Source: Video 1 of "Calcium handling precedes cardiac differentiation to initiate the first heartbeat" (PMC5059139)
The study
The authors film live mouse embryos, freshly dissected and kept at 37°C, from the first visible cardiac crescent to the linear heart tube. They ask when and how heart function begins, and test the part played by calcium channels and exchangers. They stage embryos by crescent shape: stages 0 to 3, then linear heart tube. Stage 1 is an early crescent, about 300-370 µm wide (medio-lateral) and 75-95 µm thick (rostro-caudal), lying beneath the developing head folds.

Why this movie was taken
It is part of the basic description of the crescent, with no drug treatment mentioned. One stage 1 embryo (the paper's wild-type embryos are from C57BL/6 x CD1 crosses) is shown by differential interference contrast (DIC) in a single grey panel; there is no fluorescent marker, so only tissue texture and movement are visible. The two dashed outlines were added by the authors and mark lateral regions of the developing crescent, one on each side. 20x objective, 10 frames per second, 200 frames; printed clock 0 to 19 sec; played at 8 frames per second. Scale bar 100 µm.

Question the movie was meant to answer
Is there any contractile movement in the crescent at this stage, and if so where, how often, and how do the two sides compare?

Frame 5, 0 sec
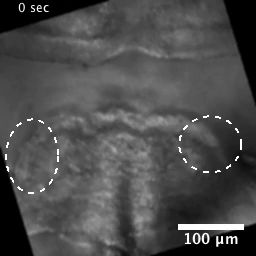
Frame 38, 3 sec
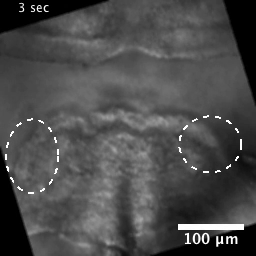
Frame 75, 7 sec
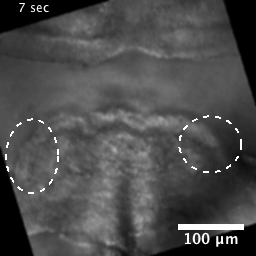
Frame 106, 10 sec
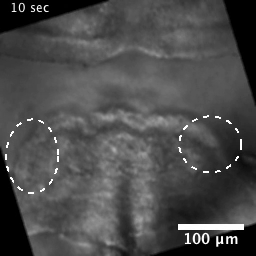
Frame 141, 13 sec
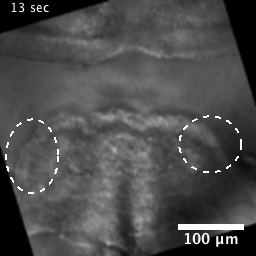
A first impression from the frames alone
Regular contraction hidden below what the eye sees in a crescent that looks still. Frames: the outlines look unchanged across the contact sheets, yet tracking in the notes finds periodic excursions of about 0.9 µm (streaked arm) and 0.65 µm (ridged arm), while the head folds stay within about 0.06 µm at that rhythm. Inference: functional contractile machinery is present on both sides at this stage, and scoring onset of beating by eye would date it too late. The lack of dropped beats or fading is orderly for such weak muscle.

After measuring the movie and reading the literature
Early heart crescent beats, barely visible in stills
In one very early mouse heart that looks still in single frames, both sides really do twitch by under a micrometre, about 82 times a minute and just after each calcium wave; the paper had already reported this beating.

No inhibitor, fixed embryo or second stage 1 DIC movie was available, so what follows rests on one embryo and leaves the force-making mechanism untested.

The crescent in this movie is beating. Both lateral arms move at 1.365 Hz, 82 per minute. At the spots that move most, the cycle-averaged excursion is 0.71 µm on the left, 0.61 µm on the right and 0.08 µm in the head. Averages over the whole rings are smaller, 0.25-0.55 µm. Injected shifts down to 0.05 µm were recovered. The rhythm is steady: 26 upstrokes per side, interval SD 20-27 ms, none dropped. The movement is not confined to the rings; weaker motion reaches the medial crescent and tissue below it.

The strongest evidence is another file of the paper. Media3 is the same recording with calcium shown: 180 of 184 frames match best at the same frame number, even after the rhythm is removed. Calcium rises at the same rate. The nearest motion upstroke follows it in 26 of 26 beats on the left (mean 72 ms) and 25 of 25 on the right (mean 120 ms). The two arms then move toward the midline. A vibration is present at 2.59 Hz, but it affects the whole frame in scan-aligned stripes.

The interpretation is half right. Functional contraction on both sides is supported for this embryo, and the authors report it with this very video. Stage 1 crescents also contain assembling sarcomere proteins. But the authors used DIC and an image-difference filter, and the ripple can be seen in a kymograph on the left arm, weakly on the right. Nothing here shows that eye scoring dates onset late. Chen et al. had already made that general point: atomic force microscopy recorded rhythmic force on both sides of the crescent when no contraction was visible. The stage 0 movie shows no fast rhythm, but tracking under its overlay is too insensitive for a firm negative.

One loose end: the paper plots stage 1 rates of about 24-34 per minute, yet this embryo beats at 82 in motion and calcium. Its calcium-defined width, 311 µm, fits stage 1, though the box ratio of 2.4 would fit stage 2. Temperature, dye, staging or a time-axis error are ordinary explanations.

Overall: a real observation, already in the source paper, with low novelty.

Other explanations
1. Stage or microscope vibration: about 1%. For: a whole-frame 2.59 Hz vibration exists and some 1.365 Hz motion reaches the head. Against: at 1.365 Hz the head is about a tenth of the arms, the arms move oppositely, and Ca2+ shares the rhythm.
2. Compression or frame-rate artefact: under 1%. Key-frame period does not match; injected shifts are recovered.
3. One arm passively dragging the other: under 5% as a full account. Each arm has its own Ca2+ transient and motion peak. For: motion also appears in medial and underlying tissue, which may be drag.
4. Yolk-sac or body movement: under 1%. The yolk-side region is weak at this rhythm.
5. Embryo older than stated: open. Ca2+-defined width is 311 µm (stage 1 is 300-370 µm), but box height 127 µm including the arms is above the stage 1 thickness and the ratio, 2.4, falls in the stage 2 range; the box is not their staging measure.

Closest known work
PMC5059139 (opened; the source): same movie and same contraction. Left over: displacement size, delays and this embryo's rate.
PMC4285868 (opened; Chen et al. 2015, overlapping authors): nearest other paper. It maps contraction by image difference and uses atomic force microscopy to record rhythmic force on left and right of the cardiac crescent where no contraction was visible, attributing it to sub-micron displacement. Same idea as the finding's inference; differs in method. Left as new: only the numbers for one embryo.
PMC5731822, PMC9409458, PMC7712379 (not opened; search openings only): later or morphogenetic heart imaging.

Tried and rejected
Key-frame compression as source: rejected. The 2.59 Hz component as cardiac: rejected. Note the beat's second harmonic near 2.7 Hz lies close to it, so I relied on the 1.365 Hz fundamental.
Against or weaker than hoped: ring averages give only about 0.25-0.55 µm peak-to-peak, so the 0.6-0.9 µm values hold at local hot spots. DIC tracking under the colour overlay is poor: in media3 only 9 of 134 traces pass ratio 10, against 44 of 180 in the main movie. The stage 0 null in media4 is thus weak evidence of absence. Beat-locked motion reaches non-cardiac tissue at low amplitude.
A mis-scaled 56 s axis in Fig 2-figsupp 1B (Methods say DIC clips last up to 20 s) could not be tested.

